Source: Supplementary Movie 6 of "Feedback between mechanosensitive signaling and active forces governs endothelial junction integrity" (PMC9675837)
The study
The authors combine a chemo-mechanical model with live imaging of cultured human umbilical vein endothelial cells (HUVECs) to ask how actomyosin contractility, VE-cadherin bonds and actin polymerization act on the contacts between neighbouring cells.

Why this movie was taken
It is part of the drug tests, in which cells are imaged before and after a compound is added. Here the drug is CK-666, an inhibitor of the Arp2/3 complex, which builds branched actin networks. Cells on collagen-coated glass express GFP-VE-cadherin (green, the adhesion protein of adherens junctions) and F-tractin (red, a reporter for F-actin). Single-slice spinning-disk confocal, one two-colour panel, one frame per min, clock printed from 0 to 60 min. According to the methods, the drug (100 µM) goes in during a pause between the ninth and tenth frames; treated frames carry the label "+CK-666". Scale bar 10 µm.

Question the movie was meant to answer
Do VE-cadherin, actin and the contact between neighbouring cells change after Arp2/3 is inhibited, and if so how, where and when?

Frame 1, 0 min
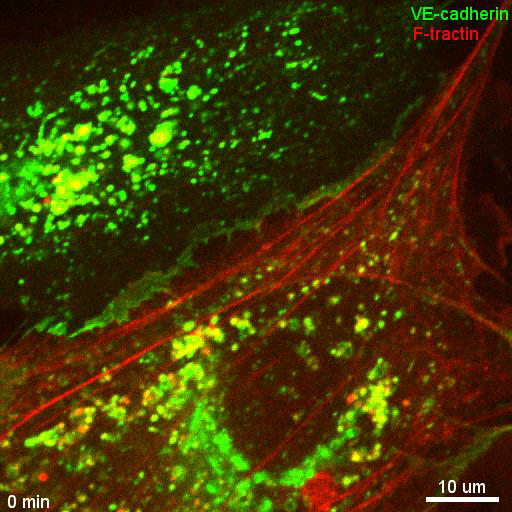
Two neighbouring endothelial cells are holding on to each other through an adherens junction, where VE-cadherin molecules bind their counterparts across the gap and connect through catenins to actin. In other endothelial work, Arp2/3 builds branched actin that pushes small lamellipodia across the contact, so that membranes overlap and new VE-cadherin bonds form, while actomyosin bundles pull on the junction. CK-666 will test how much of this contact depends on the branched network; this frame is the untreated baseline.

The contact is continuous over much of its length but uneven. VE-cadherin spreads into broad, ragged plaques several micrometres wide at one end, probably where the cells overlap, and narrows to a thin, jagged line farther along. The lower cell carries long F-actin bundles running roughly parallel to the junction and converging at its tapered corner, which suggests a tensed cell margin, although force is not measured here. The upper cell shows little F-tractin, perhaps because it expresses less reporter, so its actin is hard to judge.

Much VE-cadherin lies inside both cells, in scattered puncta and around the lower cell's dark, probable nucleus. These are likely secretory and endosomal pools, enlarged by overexpression; a single frame cannot tell delivery from uptake.

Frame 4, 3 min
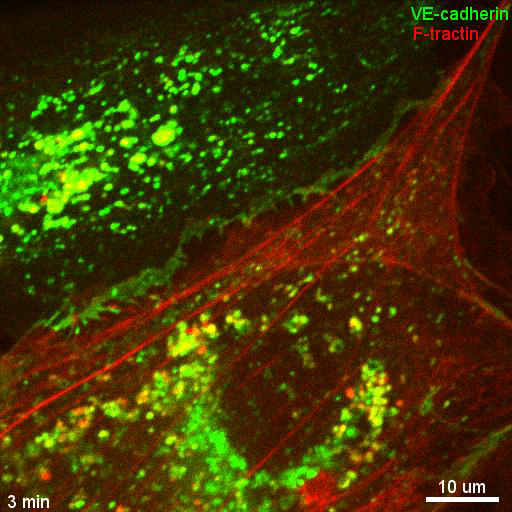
The untreated junction is already remodelling and moving within minutes, while the long actin bundles that flank it largely stay in place. Where the cells probably overlap, the VE-cadherin contact shifts by about 2 µm toward the upper cell by 3 min, although the vesicles of the two cells keep their distance, so it is the contact that moves. Its broad plaque loses its smooth lower edge and becomes a comb of fine teeth pointing into the lower cell, with short F-tractin streaks among them. Teeth also become more numerous along the thin middle stretch, and diffuse F-tractin fills part of the dark strip between bundles and junction.

The lower cell is probably pushing a thin, actin-rich sheet toward its neighbour, with Arp2/3 a likely driver; the teeth could be VE-cadherin drawn out by actin pulling, or bonds left as membranes slide over each other. A small focus change could contribute.

The upper cell's VE-cadherin vesicles rearrange from minute to minute, consistent with active trafficking, while its largest compartment stays put. No delivery to the junction can be traced. This natural motion is the baseline for judging CK-666.

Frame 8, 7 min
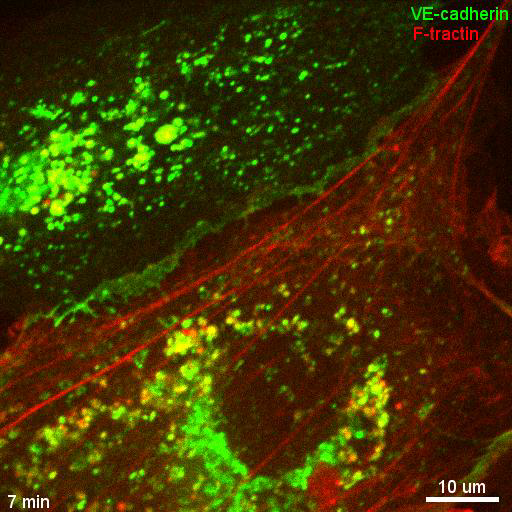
Still untreated, the two cells are smoothing their contact from a toothed, kinked line into a straighter, more even one. Along the middle stretch VE-cadherin teeth persist at 4 min, dwindle at 5 min and are mostly gone by 6–7 min, while the sharp kink beside them straightens. The line itself stays narrow, about 1.3 µm across, so the cells have lost their teeth without yet visibly enlarging the contact. The far end creeps roughly another micrometre toward the upper cell. A likely cause is a lamellipodium of the lower cell advancing along the contact and taking up the teeth, but one optical slice cannot show membrane overlap directly. The teeth were therefore transient, fitting a cycle in which actin pushing alternates with pulling. At the far end the comb persists as fewer, branching strands, so neighbouring stretches are in different states.

The lower cell keeps its main actin bundle beside the junction, although several others fade, through disassembly or a slight focus shift. A neighbouring cell at the edge shows changing F-tractin-rich protrusions that come and go within a minute or two, so actin assembly is active before CK-666.

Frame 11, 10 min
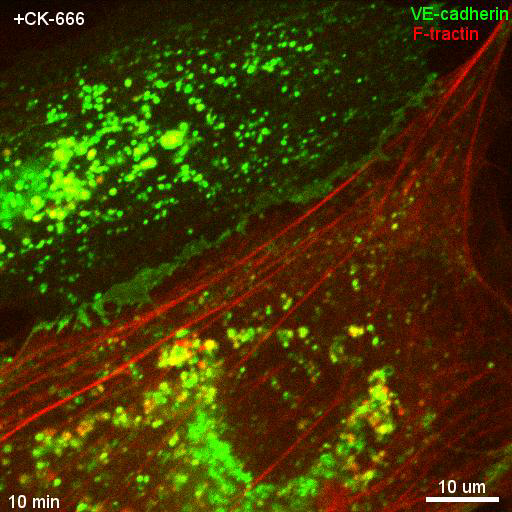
In the last two untreated minutes the cells briefly broaden their contact: along the middle stretch VE-cadherin spreads from a line about 1.3 µm wide into a fainter band about 2.5 µm wide by 9 min, as expected if a sheet of one cell slides under or over its neighbour and bonds disperse over the overlap. The far end has by then moved about 3.5 µm toward the upper cell since the start, so this junction was travelling well before treatment. The 10 min frame, the first labelled +CK-666, shows a reversal in the middle: the band is back to about 1.4 µm and its edge turns ragged, although the plaque, if anything slightly broader, and the contact itself persist.

The neighbouring cell's F-tractin-rich protrusions are absent at 10 min, but they had faded by 9 min and had paused before, and the F-tractin patch near the lower cell's nucleus had also been shrinking since about 6 min. Neither loss can be credited to the drug. The lower cell's long bundles stand out more clearly. Narrowing of the overlap is what Arp2/3 inhibition would predict, but the junction also changed shape before treatment, so one frame cannot establish a drug effect. VE-cadherin vesicles keep rearranging, so trafficking has not visibly stopped.

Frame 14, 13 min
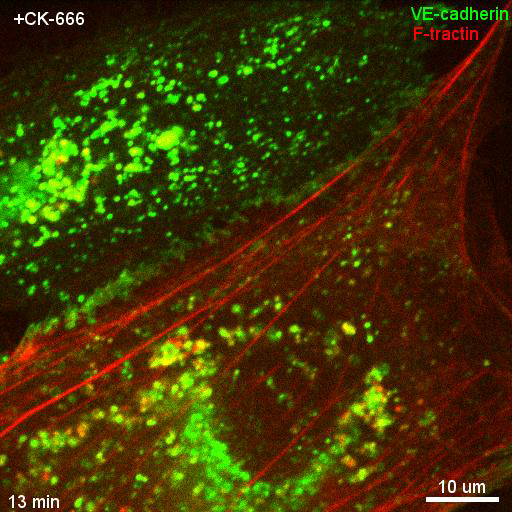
The adherens junction is losing its continuous VE-cadherin band over the first minutes in CK-666, although the two cells stay side by side. At 11 min the contact still has a clear outline. By 12–13 min the middle stretch fades and breaks into patchy strands, whereas the broad plaque toward the far end narrows, turns ragged and grows brighter, its peak VE-cadherin rising by roughly a third from 10 min. Adhesion is thus being lost in one stretch and concentrated in another. Without new branched actin, lamellipodia probably stop renewing membrane overlap, so VE-cadherin bonds that break are not replaced, while those in the plaque draw together as the overlap shrinks. A focus change is an unlikely main cause, because the neighbouring plaque brightens and the actin bundles stay equally sharp.

The lower cell keeps its long bundles, which Arp2/3 inhibition should largely spare. F-tractin gathers at the contact's far end from 12 min, where the VE-cadherin comb shrinks into a small patch, perhaps through bundling or contraction. Actin is therefore being redistributed rather than simply lost. VE-cadherin vesicles keep moving, with no visible surge of uptake from the junction.

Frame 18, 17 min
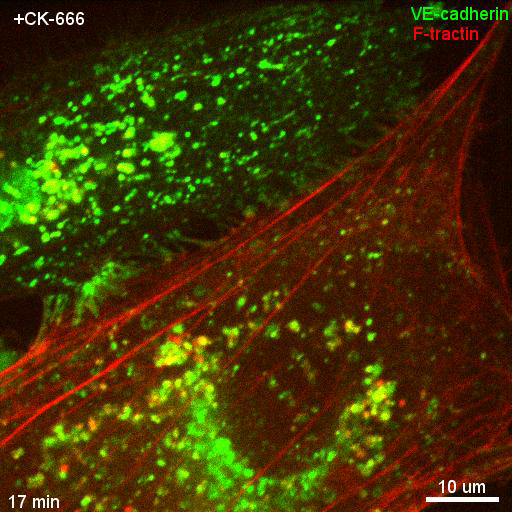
The two cells are now probably being pulled apart along the contact faster than they can rebuild their overlap. The first opening appears in the middle stretch at 14 min, only about four minutes after the first CK-666 frame, and grows from about 2 to 7 µm² by 17 min. From 15 min the faint VE-cadherin band around it resolves into separate strands running across the contact, and the cell-free wedge at the far end widens. The remaining plaque condenses into a bright fan, with strands reaching toward the lower cell's F-tractin-rich edge. These are probably membrane tethers held by surviving VE-cadherin bonds. Their sharpness argues against defocus as the reason the band was lost.

The lower cell keeps its long bundles, while diffuse F-tractin in front of them recedes slightly. Tension from these bundles, without Arp2/3-driven lamellipodia to refill the spaces, would explain the opening. Teeth also formed before treatment, but then closed within minutes; whether these do will be telling. One slice cannot prove that the gaps are complete.

Toward the upper cell's tapered end, VE-cadherin vesicles more often appear as short streaks along its long axis, suggesting continued trafficking or tubulation.

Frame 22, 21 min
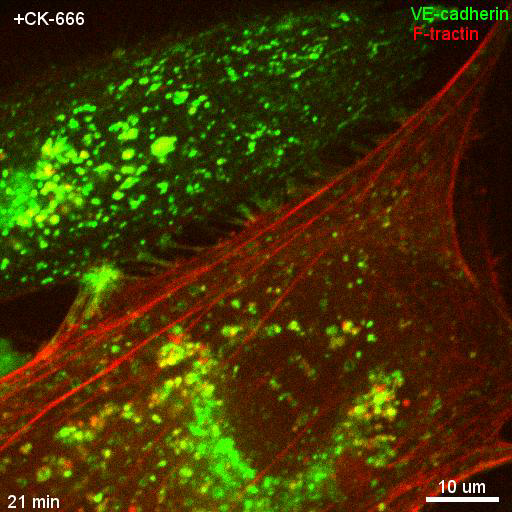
The contact is shifting from a broad seam to a few load-bearing points, and the gaps are not healing. Between 17 and 21 min the VE-cadherin fan and the separate strands beside it gather into one compact, bright patch on the upper cell's edge. The lower cell's concave, F-tractin-containing margin rises to this patch, with VE-cadherin strands converging along it, so the patch pins that margin to the upper cell. The cell-free wedge beside it nearly doubles, from about 30 to 57 µm², as they gather. Surviving bonds are probably being swept together as tension falls on fewer sites, so the bright patch need not mean newly made adhesion.

Along the middle stretch, thin strands still bridge an opening that has grown from 7 to 13 µm², and new openings with strands appear toward the lower cell's tapered corner from 18–19 min. Pre-treatment teeth smoothed over within about three minutes; these strands have lasted about six, supporting failed lamellipodial refilling under CK-666. The lower cell's bundles persist and its free margin bows about 1 µm further inward, consistent with continuing contractility. VE-cadherin vesicles keep rearranging, without an obvious stream leaving the junction.

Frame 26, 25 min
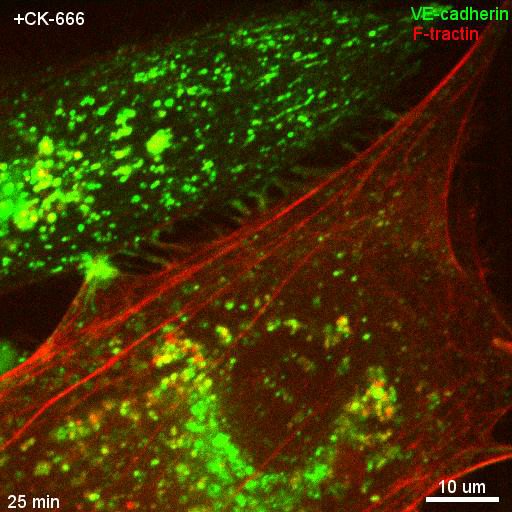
The two cells are now joined mostly by discrete strands, and the openings between them keep spreading rather than refilling. Along the middle stretch the openings reach about 19 µm² together, and toward the lower cell's tapered corner the largest grows from about 5 to 13 µm². VE-cadherin strands there stand apart more clearly, several forked at the upper cell's side. Short F-tractin fringes on the lower cell have thinned. This is probably membrane retracting around surviving bonds, now about ten minutes after strands first appeared.

The VE-cadherin patch stays compact and star-shaped and shifts about 1 µm toward the upper cell. Its broad skirt of strands thins, leaving the lower cell's concave margin as a taut, F-tractin-lined arc that ends at the patch. The persistent bundles suggest this anchor bears tension.

VE-cadherin compartments toward the upper cell's tapered end elongate along the cell, and a streak touches its largest compartment at 23 min, then disappears, consistent with continuing tubular trafficking.

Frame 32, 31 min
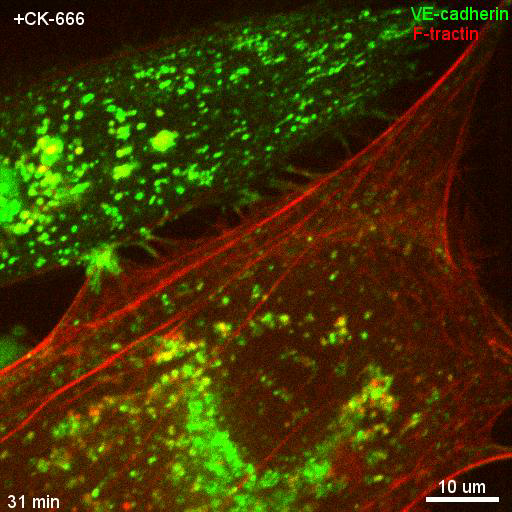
The openings between the two cells are merging as neighbouring strands let go or gather, leaving fewer VE-cadherin links per stretch of contact. In the middle stretch, just beyond the forked strands next to the star-shaped patch, two openings join into one lens-shaped gap by 27 min, which reaches about 24 µm² by 31 min. A faint F-tractin line now edges the upper cell there, so its margin probably carries cortical actin and is becoming a free edge between attachments. Toward the lower cell's tapered corner, remaining strands grow longer and thinner, as expected of tethers drawn out by separating membranes.

The patch itself holds and moves about 1 µm toward the upper cell, while its long skirt shortens into stubby arms, consistent with bonds collecting at a surviving anchor. The lower cell's main bundle barely moves, so the widening may owe more to the upper cell's margin withdrawing and fringes retracting than to the bundle shifting.

No lamellipodium refills the gaps, about 20 minutes into CK-666, although VE-cadherin vesicles keep rearranging. Continued trafficking therefore does not visibly restore the junction.

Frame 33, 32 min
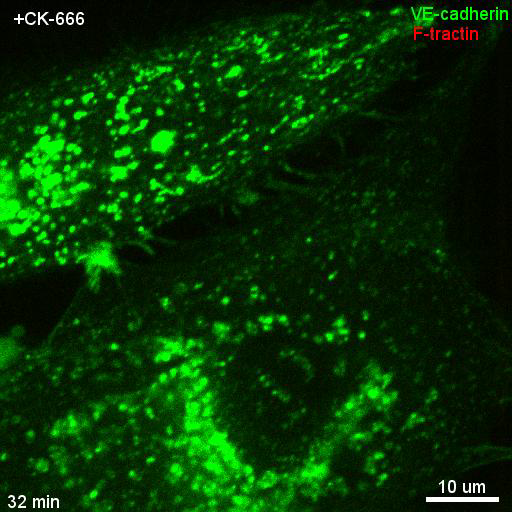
The contact holds its partly opened state over this minute: the VE-cadherin patch still anchors the two cells, and the same few strands cross the same gaps. F-tractin is missing from the entire frame, including the neighbouring cells, while the cells keep their shape. This is almost certainly a dropped channel rather than actin disassembly, so nothing can be said about the bundles here.

VE-cadherin alone still traces the bridging strands, which supports reading them as membrane carrying adhesion protein rather than bare actin fibres. It also faintly outlines the lower cell's concave margin leading to the patch. Several strands curve rather than run straight, so not all need be strongly loaded; the compact patch may bear more of the pull.

In the upper cell, a VE-cadherin compartment near the margin now has a curved tail about 4 µm long, probably a tubule or vesicles aligned on a microtubule. It does not visibly reach the junction, so trafficking continues without evident repair.

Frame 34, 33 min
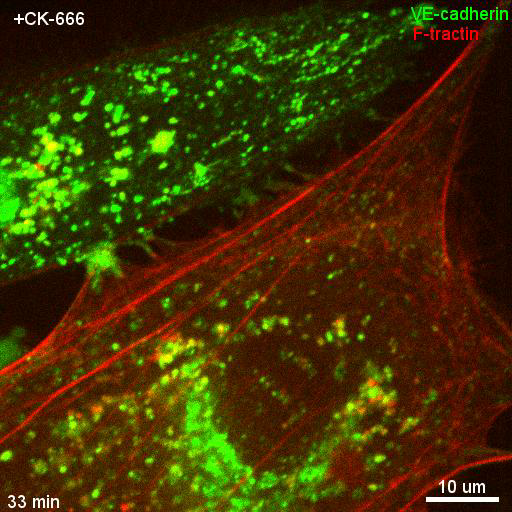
The lower cell's contractile architecture is intact after more than 20 minutes in CK-666. Its F-tractin bundles reappear in the same places, confirming that the blank at 32 min was a lost channel rather than actin disassembly. Such persistence fits unbranched, probably formin-built bundles that do not need Arp2/3 for upkeep.

The junction changes little over this minute. The VE-cadherin patch remains anchored to the lower cell's F-tractin-lined concave margin, and the forked strand beside it still crosses the gap, ending at that cell's actin-rich edge. Bonds at these sites therefore remain coupled to, or at least next to, actin on the lower cell's side. Strands nearer the tapered corner look fainter and shorter, perhaps through retraction, though one frame cannot exclude a focus change. No F-tractin-rich sheet enters the openings.

In the upper cell, the compartment's bright curved tail has shrunk to a faint thread within a minute, suggesting a short-lived tubule or passing vesicles rather than a lasting delivery route.

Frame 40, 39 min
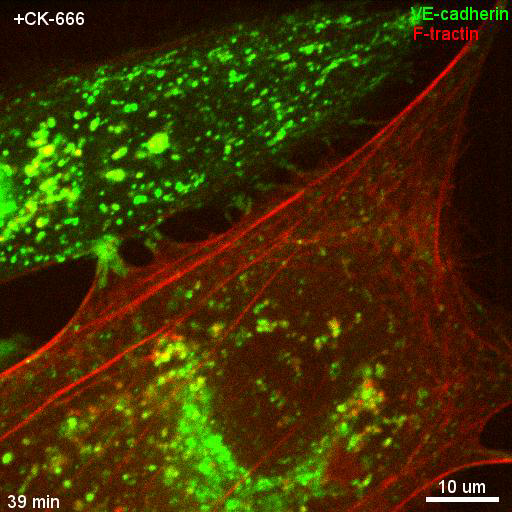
The remaining attachments are shaping the contact into a row of arches, a form expected when tensed cell margins hang between anchors. Beside the VE-cadherin patch, the forked strand gathers into a short bridge over about three minutes. The lower cell's F-tractin-containing margin now rises to meet it, leaving a rounded opening that grows from about 6 to 9 µm² on one side and the longer lens-shaped gap on the other. Farther along, a diffuse VE-cadherin bridge becomes a loop around a small dark space, perhaps an early hole.

The patch shifts about 1 µm toward the upper cell, and its arms stretch down the lower cell's concave margin, which itself draws back by about 1.5 µm and widens the cell-free wedge. Margin retreating on both sides of an anchor that holds suggests a grip under load. The strands near the tapered corner persist, so the fading at 33 min was not their complete loss. By contrast, the lower cell's opposite, free margin keeps its place, so retraction is concentrated where cells face an opening at the contact. The main bundles remain, and no clear lamellipodium closes the gaps nearly 30 minutes into CK-666.

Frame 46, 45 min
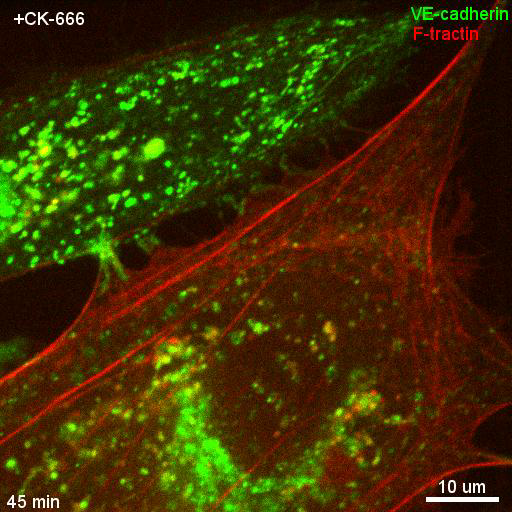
The lower cell has regained some protrusive activity while still in CK-666, without rebuilding the junction. From 42 min a ruffled, F-tractin-rich sheet appears beyond its free margin, reaching roughly 5 µm out by 45 min, while the concave actin arc behind it stays nearly in place. Diffuse F-tractin also strengthens slightly on the junction side, below the bridge beside the lens-shaped gap. This weakens the idea that protrusion is fully blocked: formin-driven assembly is possible, and so is residual Arp2/3, since CK-666 spares branching by complexes containing the ArpC1B subunit in purified assays (PMC11316031).

The larger gaps nevertheless stay open, and the lens-shaped one widens from about 28 to 33 µm². The VE-cadherin patch remains anchored, but its arms lengthen and separate, as if stretched. The small dark space inside the VE-cadherin loop disappears by 42 min, leaving a short bridge beside the F-tractin sheet, so only the smallest opening is lost; curved strands toward the tapered corner outline new small arches. New actin alone is therefore not enough for prompt resealing of wide gaps, perhaps because tension persists or too little membrane overlaps. VE-cadherin vesicles pass close to the patch at 43–44 min, but their direction is unclear.

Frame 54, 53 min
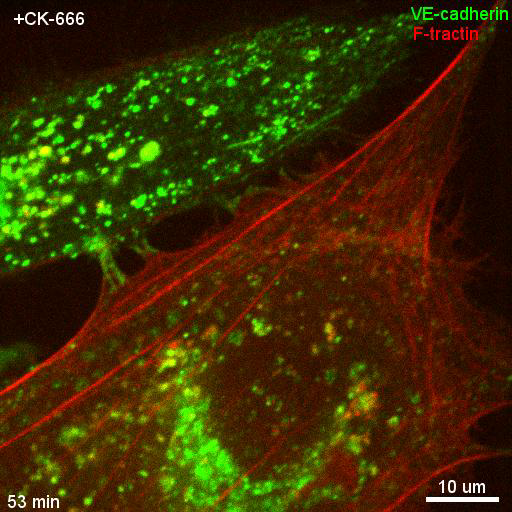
The remaining attachments are stretching and thinning, and the lower cell's brief return of protrusion is fading. Its F-tractin sheet beside the lens-shaped gap, flat-topped at 45 min, draws back to a peak held by the VE-cadherin bridge. That bridge thins from a small plaque into a narrow fork as the gap enlarges slightly, to about 36 µm², mainly because the upper cell's margin withdraws. An arch pinned at its ends fits margin tension or lost sheet support, though force is not measured.

At the far end, the concave margin below the patch retreats by about 1 µm. The VE-cadherin patch dims modestly, more than the rest of the upper cell, but still holds, with longer arms. Toward the tapered corner, the lower cell's edge carries F-tractin spikes, possibly retraction fibres.

On the free margin, the ruffled sheet dwindles to thin spikes with little sheet left between them. The protrusion at 45 min was therefore not a sustained recovery; spikes can persist without branched actin. The main bundles remain. VE-cadherin compartments line up near the upper cell's margin, yet no band reforms.

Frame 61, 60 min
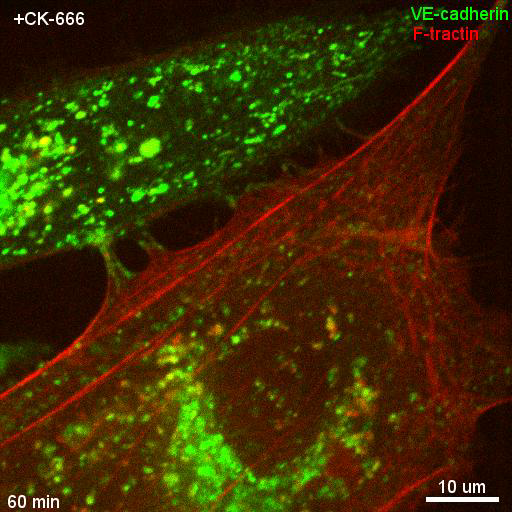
The contact ends the hour as a few stretched bridges, still unsealed about 50 minutes into CK-666. The upper cell's margin withdraws by only about half a micrometre, carrying the VE-cadherin patch with it, while the patch's arms thin and stay attached to the arched edge of the lower cell. The second bridge also lengthens, and the lens-shaped gap beside it grows from about 36 to 43 µm². The anchor therefore yields slowly without breaking, and since the lower cell's main bundle and the lower edge of the gap barely shift, much of the added stretch probably comes from the upper cell retracting. Toward the tapered corner, most F-tractin spikes shorten, leaving one thin curved strand.

On its free side, the lower cell again spreads a diffuse F-tractin sheet, partly filling the dark openings there, so protrusion under CK-666 is intermittent and local.

Around 56 min a VE-cadherin thread reaches the upper cell's largest compartment and is gone by 58 min, so tubular trafficking continues. The sequence supports loss of junctional refilling after Arp2/3 inhibition, but without a vehicle control here, spontaneous retraction remains possible.

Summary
Two endothelial cells keep contact by balancing actin protrusion, which renews membrane overlap, against contractile pull on VE-cadherin bonds. Before treatment (0–9 min) the contact cycles and travels: teeth appear by 3 min, smooth out by 6–7 min, and the middle line broadens from about 1.3 to 2.5 µm at 8–9 min, while the far end moves about 3.5 µm toward the upper cell. In CK-666 the band narrows at 10 min, its middle turns patchy by 13 min, a first opening appears at 14 min, and strands separate at 15–17 min. The two main middle openings merge by 27 min. Surviving VE-cadherin gathers into a compact anchor at 17–25 min, and the lower cell's margin hangs between attachments as arches by 39 min. The main F-tractin bundle persists, as expected if bundles need little Arp2/3 and keep the margin tensed. Protrusion returns locally at 42–45 min, wanes by 53 min and partly recovers by 60 min, yet the junction never reseals. By then, thin bridges still join the cells as the upper cell's margin slowly withdraws.

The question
The movie answers partly: the changes are clear, but their cause is not proven. After CK-666, the continuous VE-cadherin contact becomes discrete strands and a few anchors. The lens-shaped middle gap grows from about 2 µm² at 14 min to 13, 24 and 43 µm² at 21, 31 and 60 min. Sheet-like F-tractin recedes modestly beside the junction while the main bundles remain, fitting failed refilling by branched actin under continuing tension; in other endothelial work CK-666 blocks these junctional lamellipodia (PMC5738342). The study's second CK-666 movie (Movie 7) agrees: strands and gaps appear within about two to four minutes of the drug label and persist to 60 min. However, an untreated control (Movie 1) also opens strand-crossed gaps from about 19 min. There, F-tractin-rich sheets enter and refill several from about 35 min, although others open. Opening alone is therefore not specific to the drug; its promptness and the lack of refilling are the stronger evidence. No vehicle control is shown here, and neither tension nor Arp2/3 activity is measured.

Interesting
First, one VE-cadherin patch outlasts most of the contact, from about 21 to 60 min, and yields without breaking while it moves several micrometres toward the upper cell. It may be a reinforced anchor, or simply the last overlap at a corner. I am fairly sure it persists, unsure of its strength. Vinculin imaging, FRAP and laser cutting of the adjoining actin arc would test this.

Second, the lower cell's free margin protrudes again after 42 min while the larger gaps stay open; in Movie 7, actin sheets also re-enter gaps without sealing them. Residual Arp2/3 is plausible, because CK-666 does not stop branching by ArpC1B-containing complexes (PMC11316031); formins could also drive it, and tension could prevent resealing. The protrusion is clear, the mechanism a guess. Arp2/3 imaging, formin inhibition, CK-666 washout and added myosin inhibition would separate these.

Third, the upper cell's VE-cadherin compartments look more streak-like toward its tapered end at about 17–30 min and slightly better aligned with its long axis afterwards. The change is small and uneven, since they were already partly aligned before treatment. Microtubule-guided tubulation or changed cell shape could explain it; confidence is low. Microtubule labelling and surface-tagged VE-cadherin, with vehicle controls, would help distinguish recycling from delivery.

